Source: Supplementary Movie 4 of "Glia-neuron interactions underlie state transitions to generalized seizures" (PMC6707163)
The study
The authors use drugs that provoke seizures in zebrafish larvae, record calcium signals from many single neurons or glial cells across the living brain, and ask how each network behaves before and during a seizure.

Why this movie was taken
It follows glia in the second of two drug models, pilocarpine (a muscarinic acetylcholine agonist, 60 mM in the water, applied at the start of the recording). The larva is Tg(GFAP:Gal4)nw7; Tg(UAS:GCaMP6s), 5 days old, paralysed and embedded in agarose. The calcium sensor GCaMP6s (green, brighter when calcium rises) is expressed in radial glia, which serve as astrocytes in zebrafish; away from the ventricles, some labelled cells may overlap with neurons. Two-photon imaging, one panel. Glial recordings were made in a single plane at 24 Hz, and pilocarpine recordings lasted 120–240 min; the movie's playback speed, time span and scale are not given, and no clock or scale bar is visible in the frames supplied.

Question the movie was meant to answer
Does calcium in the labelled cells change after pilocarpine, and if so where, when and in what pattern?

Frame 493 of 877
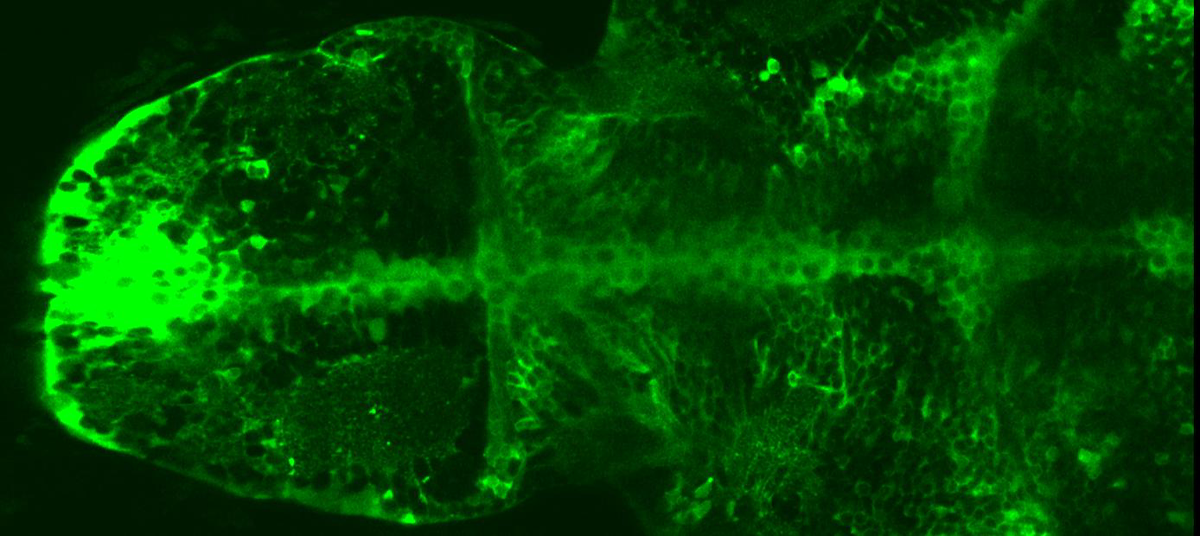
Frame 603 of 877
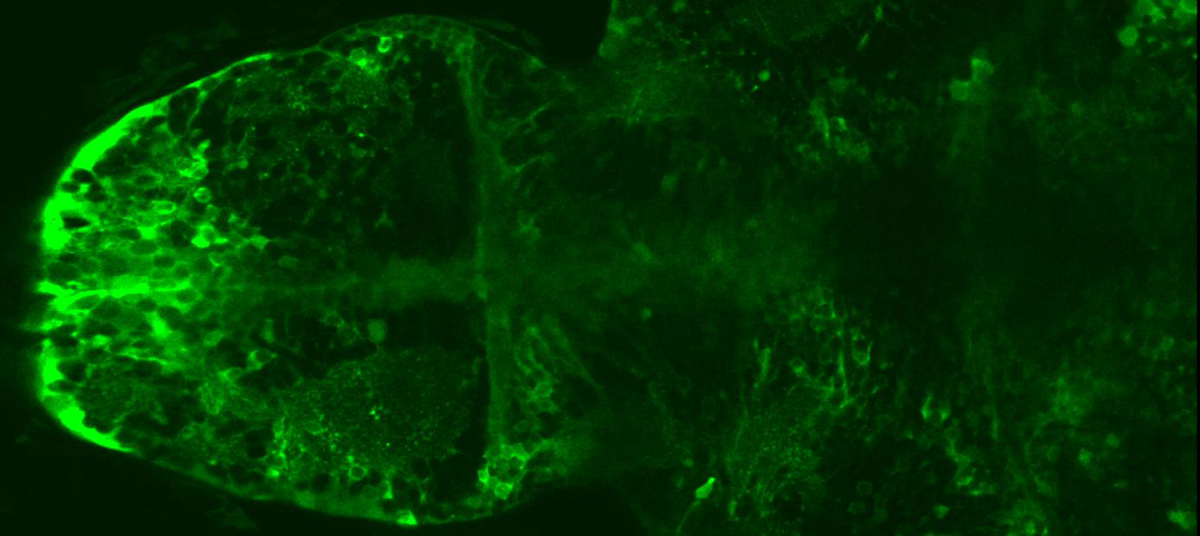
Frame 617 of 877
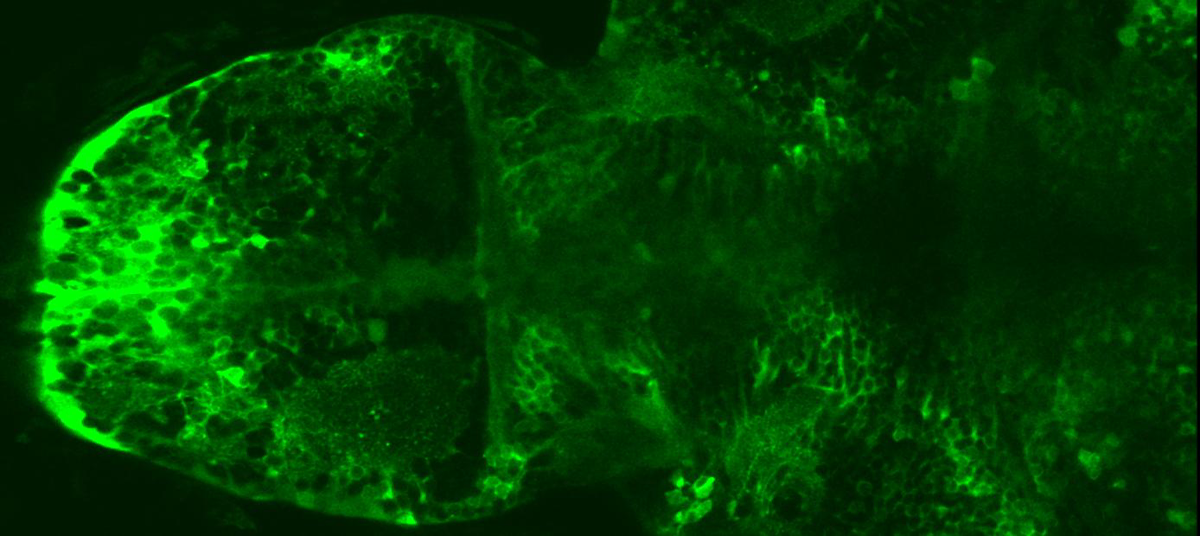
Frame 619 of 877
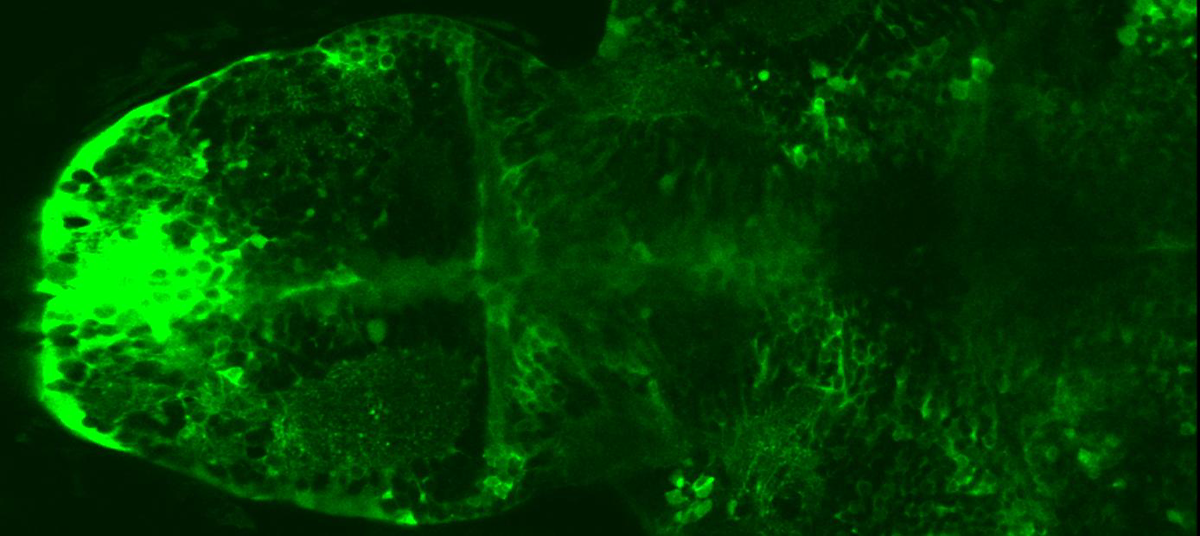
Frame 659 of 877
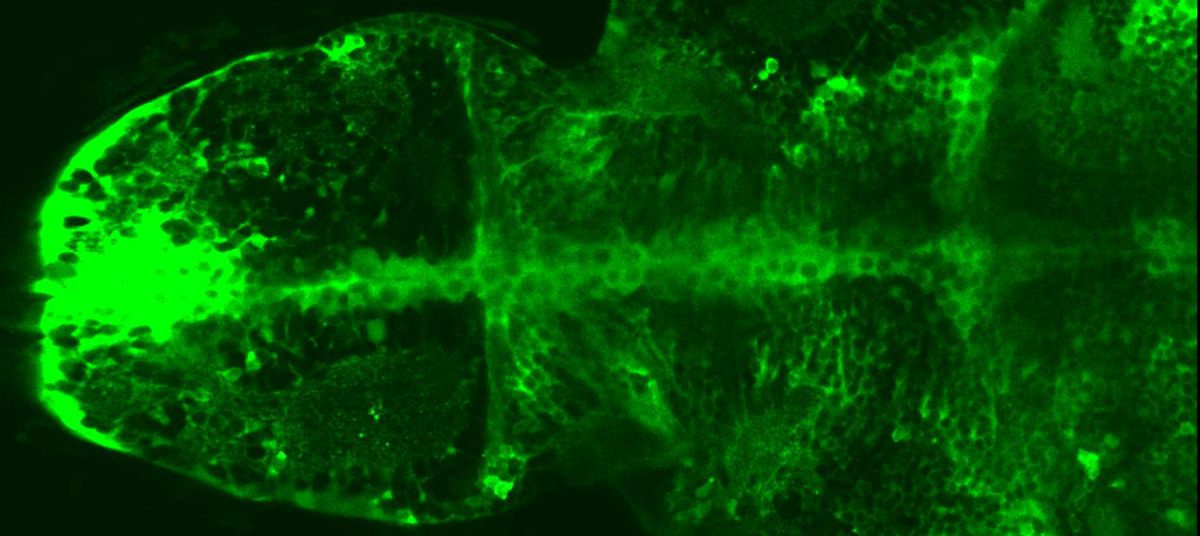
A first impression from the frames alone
A functional boundary along the ventricular midline limits both spread and recovery. Seen: the midline lights continuously past this level at 493-501, so the rear part carries sensor. At 526 the rear part has emptied while the front part stays loaded up to a fairly sharp end. At 619-626 the second event fills the midline only up to about the same place. At 726-741 the slow-clearing part ends there again. The early local burst in note 1 also arose at the rear end of the labelled midline and did not travel on. Inference: the same position acting as a limit in several events suggests separate glial compartments, with weak gap-junction coupling, different input or different calcium handling on either side. A step in cell depth or expression could exaggerate it.

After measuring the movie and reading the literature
Rear midline glia join one burst weakly
In one seizing fish larva, support cells along the midline just behind the thalamus took only a small part in one of four large calcium bursts and cleared the first burst sooner than the cells in front, but every large burst reached them almost at once, so the line is not a wall to spread.

The tests that would show a boundary to spread came out against it or cannot be run. None of the four large events stops at the line. The second, which seemed to, rises behind it in 21 of 21 cells, simultaneously with the front at the sampling used, about 8 s. In the PTZ fish, six of six pre-seizure events recruit the rear relatively more than most of the front. Coupling, other focal planes and neural input could not be tested.

What remains is a difference in response size. In the second event, 15 of 15 cells at x 700-810 reach 0.51-0.75 of their first-event rise, and 21 of 21 cells at x 860-1000 only 0.04-0.24, though both groups rose similarly in the first. Five cells between are intermediate. The fitted edge stays at x 822-832 through most phases, one or two cell rings wide.

The labelled strip itself changes there: the same step exists at rest. Brightness-matched pixels still differ six- to eightfold, but matched cells are few, 10 in front and 5 behind. A nonlinear sensor could also hide part of the rear response.

Nor does the line divide front from rear generally. Far-front cells also respond weakly in the second event (median 0.21, 9 cells), and five cells further back join a small early event more strongly than the front does (0.22 vs 0.10). The responsive zone is better called an island. The early burst ends as sharply in front as behind and passes the line by about 20 px.

Recovery is less clear. After the first event all 21 rear cells halve sooner than the front median, with ranges that meet. After the third the band differs little (28 vs 30 frames), and after the second the gap is 14 vs 10. In the early burst the trend towards quicker clearing at the rear is weak (17 cells, p = 0.053). Load may explain much of it.

The source paper plots these events for telencephalon and thalamus (Supplementary Fig. 7), but its cells end at x about 814, so the rear group is left out. It already reports regional recruitment of glia (Supplementary Fig. 5). What is new is small: in one fish and one event, the cells just behind the thalamus took little part. The cause is untested. Repeating it in other pilocarpine fish, in several planes with neurons imaged alongside, would decide.

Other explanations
1. Weak gap-junction coupling. For: narrow edge in E2. Against: all four large events appear on both sides with little or no lag, and the early burst passes the line. Needs dye coupling or connexin block. About 10%.
2. Expression, depth or haze. For: the same step at rest. Against: brightness-matched pixels and the few matched cells still differ. About 20% as the main cause.
3. Sensor nonlinearity hides a moderate rise in rear cells with low resting calcium. Not excluded; about 15%.
4. Recovery reflects load or saturation rather than cell type. For: after E2 the gap shrinks to 14 vs 10 frames, and the band recovers from E3 like the front (28 vs 30). Against: weak evidence only; in the early burst, 17 cells with no link between amplitude and remaining signal (rho -0.05) show less signal left towards the rear (rho -0.48, p = 0.053). I cannot choose.
5. Focus shift during 525-817: about 5%.

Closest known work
Nearest: PMC6707163 (opened), same data, regional glial recruitment shown for telencephalon versus thalamus, dye coupling and connexin 43. Left as new: the cells behind its thalamic ROIs respond at 0.04-0.24 in E2.
PMC9297858 (opened by keyword): same glial line, eaat2a mutants; global astroglial events often recruit anterior forebrain last. Same kind, staged recruitment; no edge behind the thalamus in the passages read.
PMC8706707 (opened by keyword): gfap-GCaMP6s waves pass from hindbrain through cerebellum to midbrain and are inhibited by a gap-junction blocker; speaks against an absolute barrier.
PMC6277822, PMC4173286 (search result only): shape of astrocyte coupling in rodents.

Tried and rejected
Halted wave: tested and not seen at about 8 s sampling. Two compartments: rejected, far-front and hindmost cells do not fit. Brightness step alone: rejected by pixels, few matched cells. Drift or focus: rejected for 525-817. Display clipping: ridge means stay below 255 in E1; sensor saturation is not excluded. First early-burst measure used a window after its onset, redone. Not possible: several planes, atlas registration, coupling or connexin tests, neural signal in this fish.

